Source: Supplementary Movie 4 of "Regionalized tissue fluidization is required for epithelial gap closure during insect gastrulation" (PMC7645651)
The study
The authors film embryos of the red flour beetle, Tribolium castaneum, as the serosa, an extraembryonic epithelial sheet whose cells do not divide, spreads over the egg. The opening in the sheet on the ventral side is called the serosa window. They use live imaging, cell tracking, laser cuts and gene knock-down to study the sheet's cells and mechanics.

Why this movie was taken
It follows individual serosal cells at the window's edge, at the paper's stages 4-5. The embryo is transgenic for LifeAct-eGFP, which labels filamentous actin (greyscale), with no knock-down or cut described. Confocal time-lapse, ventral view, anterior to the left. Left: raw frames. Right: the same recording with selected cells filled in colour; coloured lines appear to be their tracks, and line colours need not match cell colours. Some areas inside the window are black only on the right; the paper does not explain this. Clock is hh:mm, 00:00 to 01:36, 49 frames (about 2 min apart if evenly spaced). Scale bar 50 µm.

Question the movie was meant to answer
What do individual serosal cells at the edge of the window do over time, in shape, position and neighbours?

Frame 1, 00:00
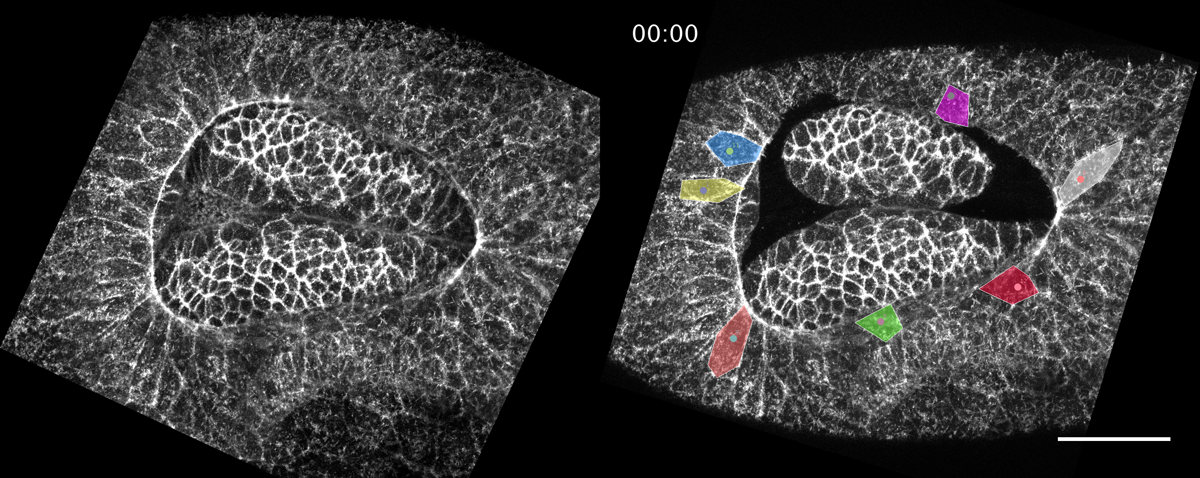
The serosa is a single, non-dividing epithelial sheet that wraps the egg, and here it still has to close over the embryo's ventral side. Its remaining opening, the window, is about 150 by 100 µm and exposes two lobes of small, tightly packed embryonic cells with strong cortical actin, probably the head lobes on either side of the midline. Serosal cells around it are larger and flatter, with a meshwork of fine actin across their surfaces.

From other work, a supracellular actomyosin cable runs along this rim and helps close the window, which forms between a posterior fold advancing anteriorly and smaller anterior and lateral folds (PMC11274815). A shortening rim poses a packing problem: its cells must narrow, or some must leave the edge by exchanging neighbours. Seven marked cells around the rim can show whether leaving occurs, but, being chosen cells, not how common it is.

LifeAct already marks a bright, nearly continuous band along the anterior edge and at the pointed posterior end, consistent with that cable; it is fainter along parts of the lateral edges. Many anterior and posterior cells are elongated toward the opening, as if pulled by the rim or crowded along it, whereas the marked lateral cells are more compact. The forces may therefore be uneven, but one frame of actin cannot measure tension or show movement.

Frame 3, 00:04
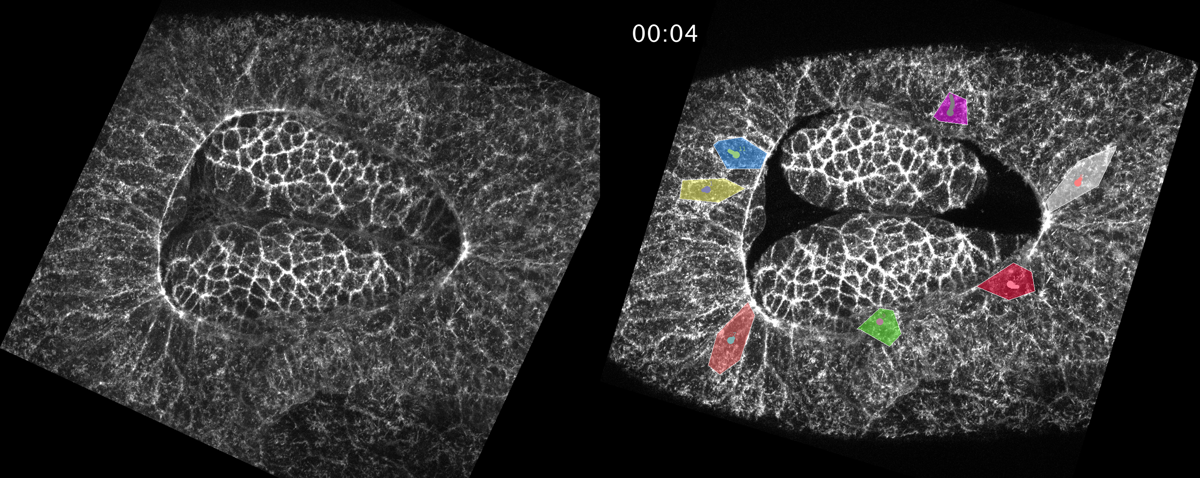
The serosa is closing in on the embryo, mainly along the window's long axis. The opening shortens by about 10 µm in four minutes, while its width changes much less. The anterior rim advances across the dark gap in front of the head lobes, so the sheet is moving relative to the embryo rather than drifting with it. The posterior tip also moves inward, but the two panels differ on which end contributes more.

LifeAct stays concentrated at the posterior tip and along the anterior edge, with bright points where cell borders meet the rim. This fits a contracting cable drawing attached cells inward, though pushing by the surrounding sheet could contribute. The elongated posterior cell's tip follows the rim, and one anterior cell advances with it; the lateral cells move little. All seven keep roughly their shapes, and no neighbour exchange is clear, so early closure has not yet visibly required marked cells to leave the edge. The weaker raw signal probably reflects focus or bleaching, not actin loss.

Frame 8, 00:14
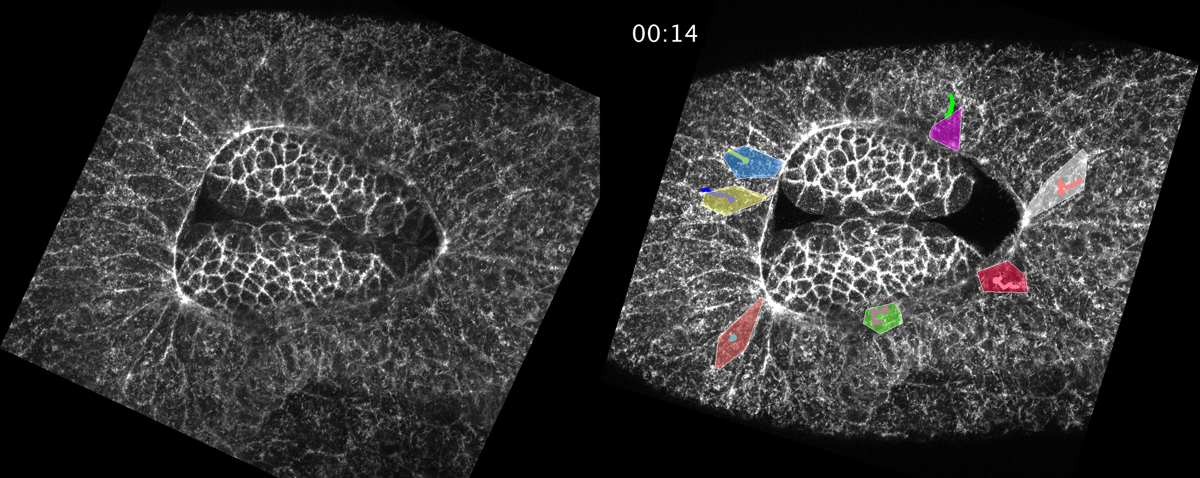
The serosa is now closing from its sides as well as its ends. The window shortens by roughly 15-20 µm in ten minutes and narrows by about 10 µm, so the earlier long-axis bias has weakened. Both panels now agree that the anterior and posterior rims advance inward, the posterior tip slightly more.

Cells respond unevenly. One marked lateral cell travels about 10 µm toward the opening and, from about 00:10, tapers into a wedge pointing at the rim. The marked cell at the anterior corner also narrows toward its bright actin focus. This is what a shortening cable should do to attached cells, though crowding could shape them similarly. The cell beside the posterior tip instead loses its long point and becomes blunter, perhaps because its rim contact is changing; no neighbour exchange is resolved. The opposite lateral cell barely moves.

LifeAct remains strong along the anterior rim and at the posterior tip, consistent with a persistent cable, but does not show its tension.

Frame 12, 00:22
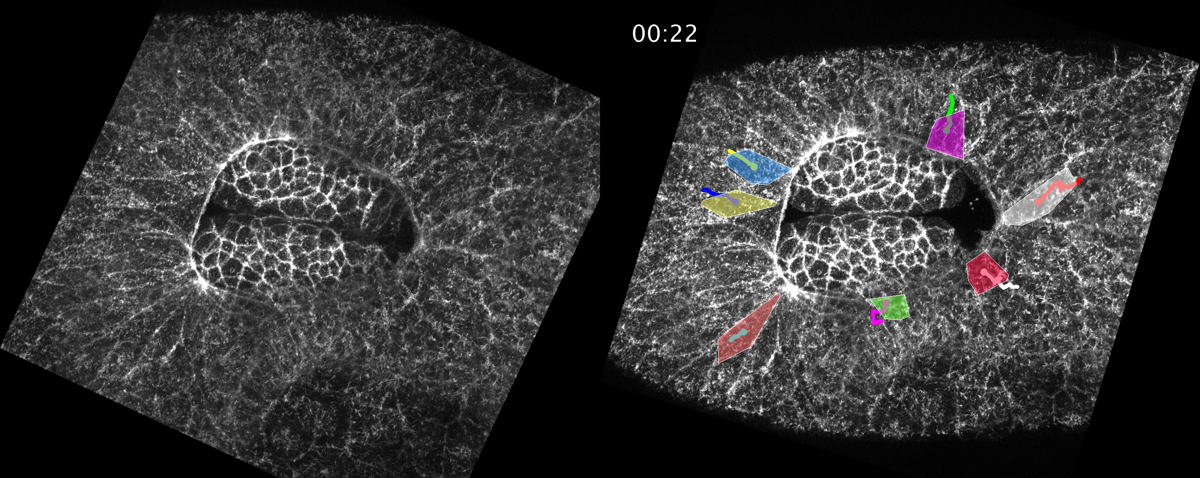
The serosa keeps closing on all sides, probably a little faster along the long axis: in eight minutes the window shortens by roughly 20 µm and narrows by about 10 µm. The posterior rim advances further than the anterior one, and the sheet now covers more of the outer margins of the head lobes.

The marked cells respond according to position. The anterior cells, including the one at the bright corner, keep tapered tips at the advancing rim while their rear ends lag, most obviously in one that lengthens and thins. This favours pull at the rim over simple pushing from behind. The lateral cell that had barely moved shifts toward the opening from about 00:18, whereas the opposite lateral cell stretches toward it with a broader front, so its earlier wedge was not progressive narrowing. Beside the posterior tip, the blunted cell regains a point.

LifeAct stays strong anteriorly, but the posterior focus weakens as that end rounds, perhaps through cable reorganisation or focus. No marked cell clearly leaves the edge.

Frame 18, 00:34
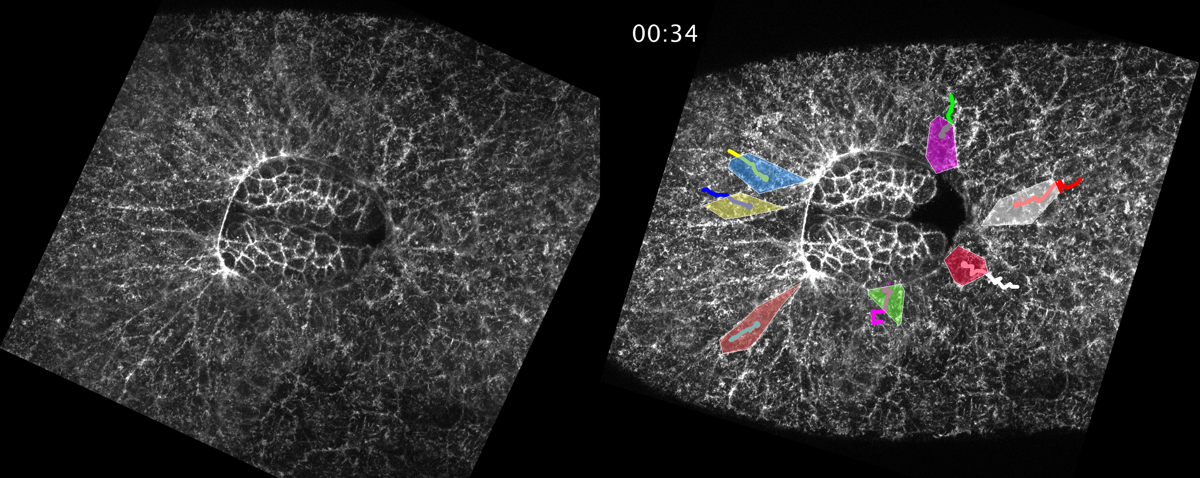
The serosa now appears to be removing cells from its rim as it closes. The window shortens by about 20-25 µm and narrows by about 15 µm in 12 minutes, roughly its earlier pace, with both ends advancing. Of the two neighbouring anterior cells, one keeps its tip at, or within a few micrometres of, the bright rim; the other's tip stays almost still from about 00:28 while the rim moves on, and ends roughly 10 µm behind it. The long posterior cell also ends with a gap of about 5 µm between its blunted tip and the rim. Their neighbours have probably met ahead of them, but those new contacts are not resolved.

Other cells shed rim length while staying at or near the edge: one posterior lateral cell narrows markedly by 00:26, then elongates and tapers toward the opening. The opposite lateral cell instead keeps a broad front and narrows at its rear, so crowding is uneven. LifeAct stays strongest anteriorly, consistent with a persistent cable there. The outlines are hand-placed, so small gaps remain uncertain.

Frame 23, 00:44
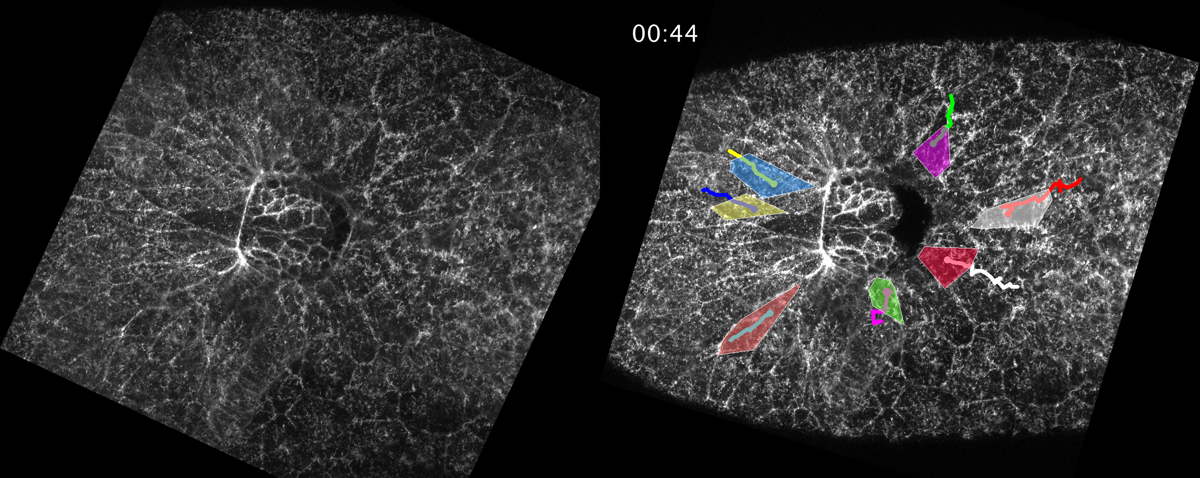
The serosa is now taking more cells out of its rim, strengthening the idea that a shortening edge sheds members. Closure also quickens: the window shortens from about 75 to 50 µm in ten minutes. The anterior neighbour that held onto the rim starts to slip back, its tip about 5 µm short by 00:44, and the corner cell's tip stays put while the bright corner moves on. The long posterior cell is left roughly 20 µm back, as the posterior rim advances about twice as far as the anterior one. Unmarked neighbours must occupy the space ahead, though their new contacts remain unresolved.

Cells staying near the rim remodel differently. One posterior lateral cell extends a point along the edge, its opposite number becomes kite-shaped, and the broad-fronted lateral cell narrows its front by 00:42.

LifeAct marks an anterior rim that straightens between two bright corners, as expected if a tensed cable anchors there. The visible head lobes shrink even beside the dark posterior gap, so the embryo is probably also shifting or sinking, not just being covered.

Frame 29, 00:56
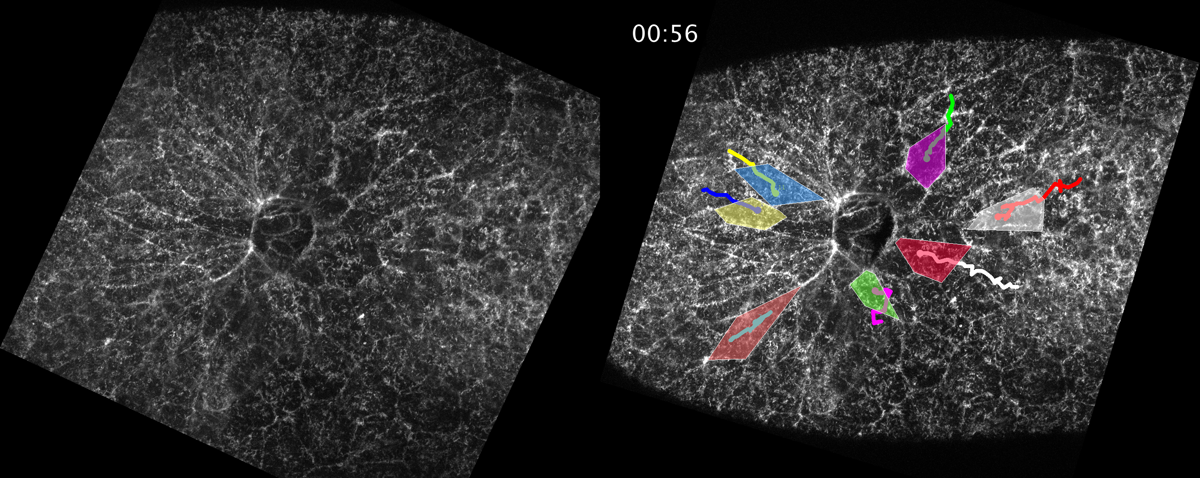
The serosa closes mainly from behind now: the window loses nearly half of its length and about 30% of its width, with the posterior rim advancing about three and a half times as far as the anterior one. The straight anterior LifeAct band also shortens by about 40% while its two bright corners draw together, as a contracting cable would do.

Marked cells diverge further. The long posterior and one lateral cell are left farther behind, while the broad-fronted posterior cell lengthens and keeps its front at the rim, and its lateral neighbour shifts anteriorly beside it. The anterior neighbour with the stalled tip becomes blunter and more polygonal, perhaps relaxing after losing rim contact. The other stays close behind the upper corner without clearly rejoining it: the gap narrows to about 3 µm in one frame, at 00:54, and is about 5 µm again at 00:56, a flicker within the uncertainty of a hand-placed outline.

Inside, the bright mesh of small embryonic cells gives way to fewer, fainter, larger outlines, probably as the embryo sinks from focus; those outlines may be another layer, possibly amnion.

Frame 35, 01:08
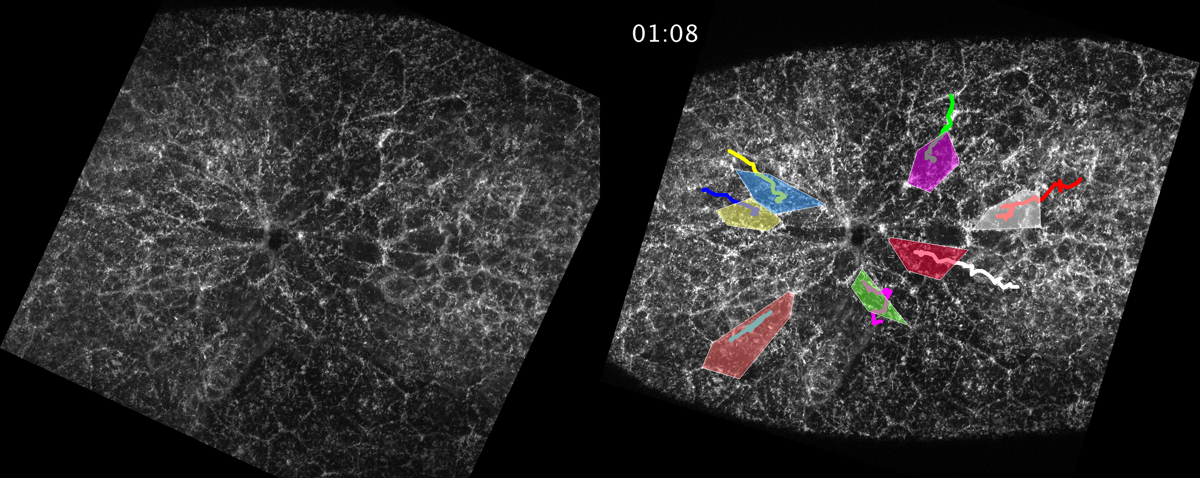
The serosa has almost sealed the window, mainly by drawing in a rim that most marked cells no longer share. The opening loses about two thirds of its diameter, fastest after 01:02, and the posterior edge travels roughly twice as far as the anterior. The straight anterior LifeAct band and its two corners contract into a tiny rounded ring, with actin-rich cell borders converging on it like a rosette. This fits a shortening cable, though LifeAct does not report tension.

Cells are now left behind almost everywhere. The upper anterior cell's tip stays put as the ring moves on. The broad-fronted posterior cell creeps forward but also loses the edge. Only the lateral cell with the narrowing point seems still linked to the ring, by a thin actin line. The former corner cell draws back slightly and widens, and one lateral cell becomes more polygonal, probably relaxing once released. Few cells can now border the hole, but their neighbour exchanges remain unresolved.

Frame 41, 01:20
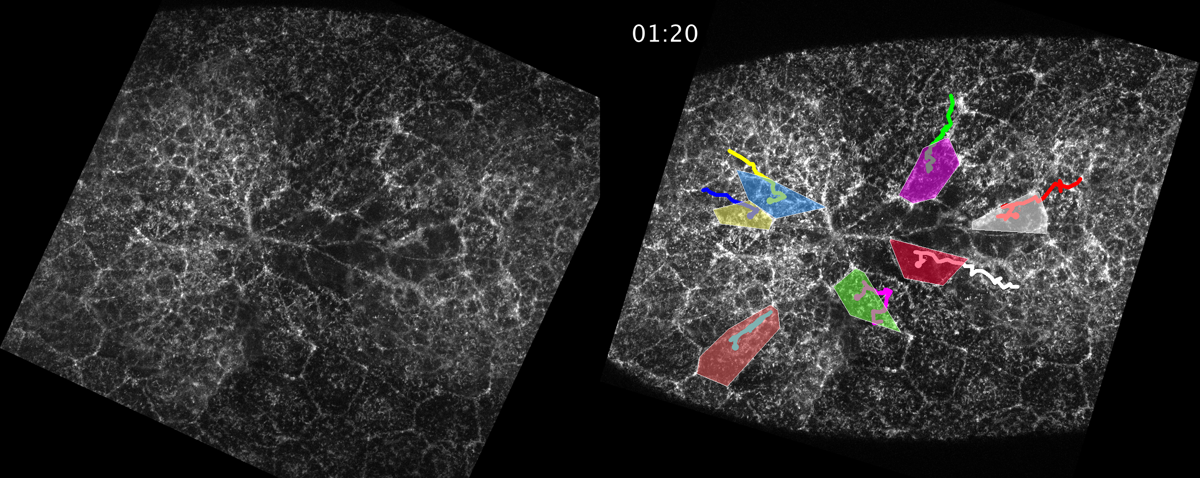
The serosa has now sealed the window, and its cells are probably shifting from closure to relaxation. The tiny ring shrinks to an actin-rich point, with no hole resolved by about 01:12, although a gap below resolution could persist. Radial cell borders first meet there like a rosette. Over the next eight minutes its centre drifts anteriorly by about 8 µm, toward the upper anterior cell's nearly stationary tip, and a thin, straight LifeAct line runs posteriorly from it. The rosette is probably resolving into new cell-cell junctions, though individual neighbour exchanges cannot be followed.

The lateral cell that seemed linked to the ring broadens markedly, mostly by 01:14, as if freed from its narrow attachment. The former corner cell's tip draws back by about 10 µm and the cell shortens, fitting elastic recoil once cable pull falls. Its opposite instead lengthens inward until about 01:14, then stops, so not every cell recoils. The posterior cells barely move.

Anteriorly, the radial actin streaks give way to a mesh of small rounded outlines. These units are far smaller than serosal cells, so they are probably embryonic cells coming into view beneath the sheet and say little about serosal tension.

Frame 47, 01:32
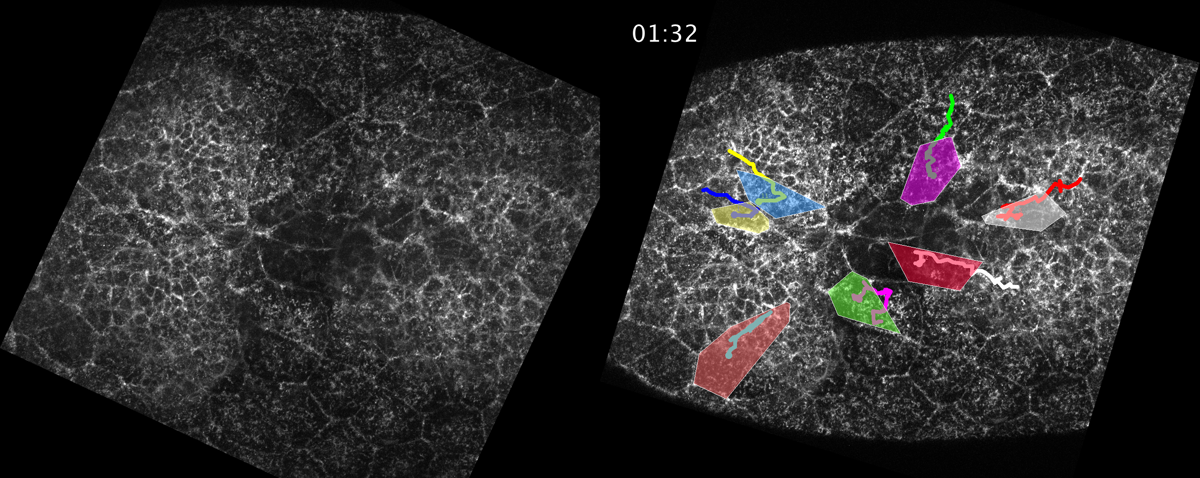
The serosa has stopped closing and is settling into a continuous sheet. No opening reappears, and a thin LifeAct line still runs posteriorly from the closure point between large, actin-poor cells. Several borders still converge there, so the rosette has at most partly resolved into ordinary junctions.

The marked cells adjust individually. The former corner cell reverses its retreat: its inner tip moves back toward the closure point by about 01:24 and its outline grows by about a third, so its earlier shortening was not a simple, lasting recoil. The lateral cell freed from the ring broadens slightly more. One posterior cell lengthens by about a quarter at its rear while its front stays beside the seam; the other keeps its forward point until about 01:28, then becomes blunter and extends backward. These changes suggest cells are spreading as cable pull fades, though late redrawing of outlines could exaggerate them. The two neighbouring anterior cells stay nearly in place.

The small rounded outlines beneath the anterior sheet are now clear, and similar ones show beneath the posterior sheet, so embryonic tissue probably lies close under the closed serosa.

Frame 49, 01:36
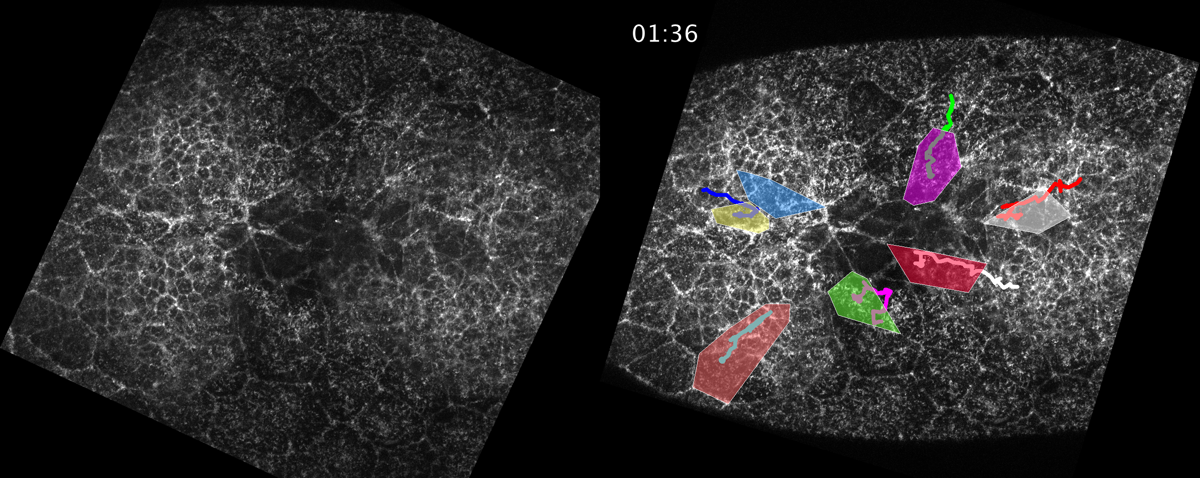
The serosa is now a closed and nearly stationary sheet: over these four minutes no gap reopens, and the two neighbouring anterior cells and the lateral cell freed from the ring do not measurably move. The rapid shape changes of closure have therefore ended, as expected if most of the directed pull is gone, although LifeAct cannot rule out remaining tension. The exceptions are small. The rears of the two posterior cells extend back by another 4-6 µm, continuing their slow spreading, while the blunter inner tip of the long anterior-lateral cell appears only in the last outline and may be redrawing.

The closure point persists beside the upper anterior cell's tip, with several actin-marked borders fanning out between the large posterior cells. Many cells probably still meet there, so the rosette remains at most partly resolved.

Across the movie, most marked cells lost the rim while a few stayed until late, showing that closure involves progressive shedding of edge cells. The authors chose these cells because they leave the edge, so they do not show what fraction of rim cells is shed. Cable contraction is the likely driver, but the neighbour exchanges themselves were never resolved.

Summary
The serosa, a non-dividing sheet, closes over the embryo by shrinking its rim and releasing cells from it. At 00:00 the window is about 150 by 100 µm, and LifeAct marks an actin-rich rim, strongest anteriorly and at the posterior tip. By 00:22 the opening is about 100 by 70 µm, and several anterior cells taper toward the rim as if pulled. From about 00:28 marked cells begin to fall behind it. After 00:34 the posterior end clearly advances faster, while a straight anterior actin band shortens between two bright corners. This probably reflects a contracting cable, known from other work (PMC11274815); in another movie of this study, rim ends cut by laser at stage 4 spring apart, so such a rim is under tension. Crowding and pushing by the surrounding sheet may still contribute, and LifeAct does not measure tension. After 01:02 the rim collapses into a small ring; no hole is resolved from about 01:12. Some released cells then widen or become blunter, as if unloaded, though not all recoil. By 01:36 the sheet is nearly still, with actin-marked borders still converging at the closure point.

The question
The movie answers this partly. Shape and position are clear: edge cells move toward the window, and many elongate or taper (00:22, 00:44), then some broaden or blunt after closure (01:20, 01:36). They behave individually: the long posterior cell is left about 20 µm behind by 00:44, the upper anterior cell stays within about 5 µm of the rim until near 00:56 before the ring leaves it, and one lateral cell appears linked to the ring until about 01:08. Most marked cells therefore lose the rim before sealing, which implies changed neighbours. The exchanges themselves are not resolved, because unmarked cells are not tracked and junctions are faint. Seven hand-outlined cells, chosen because they leave the edge, cannot give the rate of exchange or the fraction of cells shed.

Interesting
First, the posterior rim travels about 1.6 times as far as the anterior one (roughly 85 against 50 µm), yet from about 00:22 to 00:44 has the weaker actin signal. The sheet well behind the posterior rim slides about 15-30 µm forward by 00:44, whereas that far behind the anterior rim moves only about 6 µm, so the posterior sheet travels while the anterior one seems held. This fits the known anterior advance of the posterior fold and the integrin-based anterior anchoring reported during germband formation (PMC6794076), though anchoring at this stage is a guess. I am confident of the asymmetry, less of the cause. A myosin movie of another embryo in this study also shows little signal along the posterior rim; matched laser cuts at both ends would test whether tension differs.

Second, at least four marked cells roughly double or more in outlined area between 00:00 and 01:36, most of it after the window has largely closed around them. Spreading and flattening could help a non-dividing sheet cover the egg, and release from the rim may allow it. My confidence is moderate, since outlines are hand-placed, sometimes change abruptly, and egg curvature foreshortens cells. Membrane-labelled, curvature-corrected volumes would separate flattening from foreshortening.

Third, converging borders persist some 24 minutes after sealing, beside large, actin-poor cells. The rosette may resolve slowly once pull fades. My confidence is low to moderate, because underlying tissue confuses the signal. Longer imaging with a junction marker, and cuts at the closure point, would show whether it resolves and remains tense.

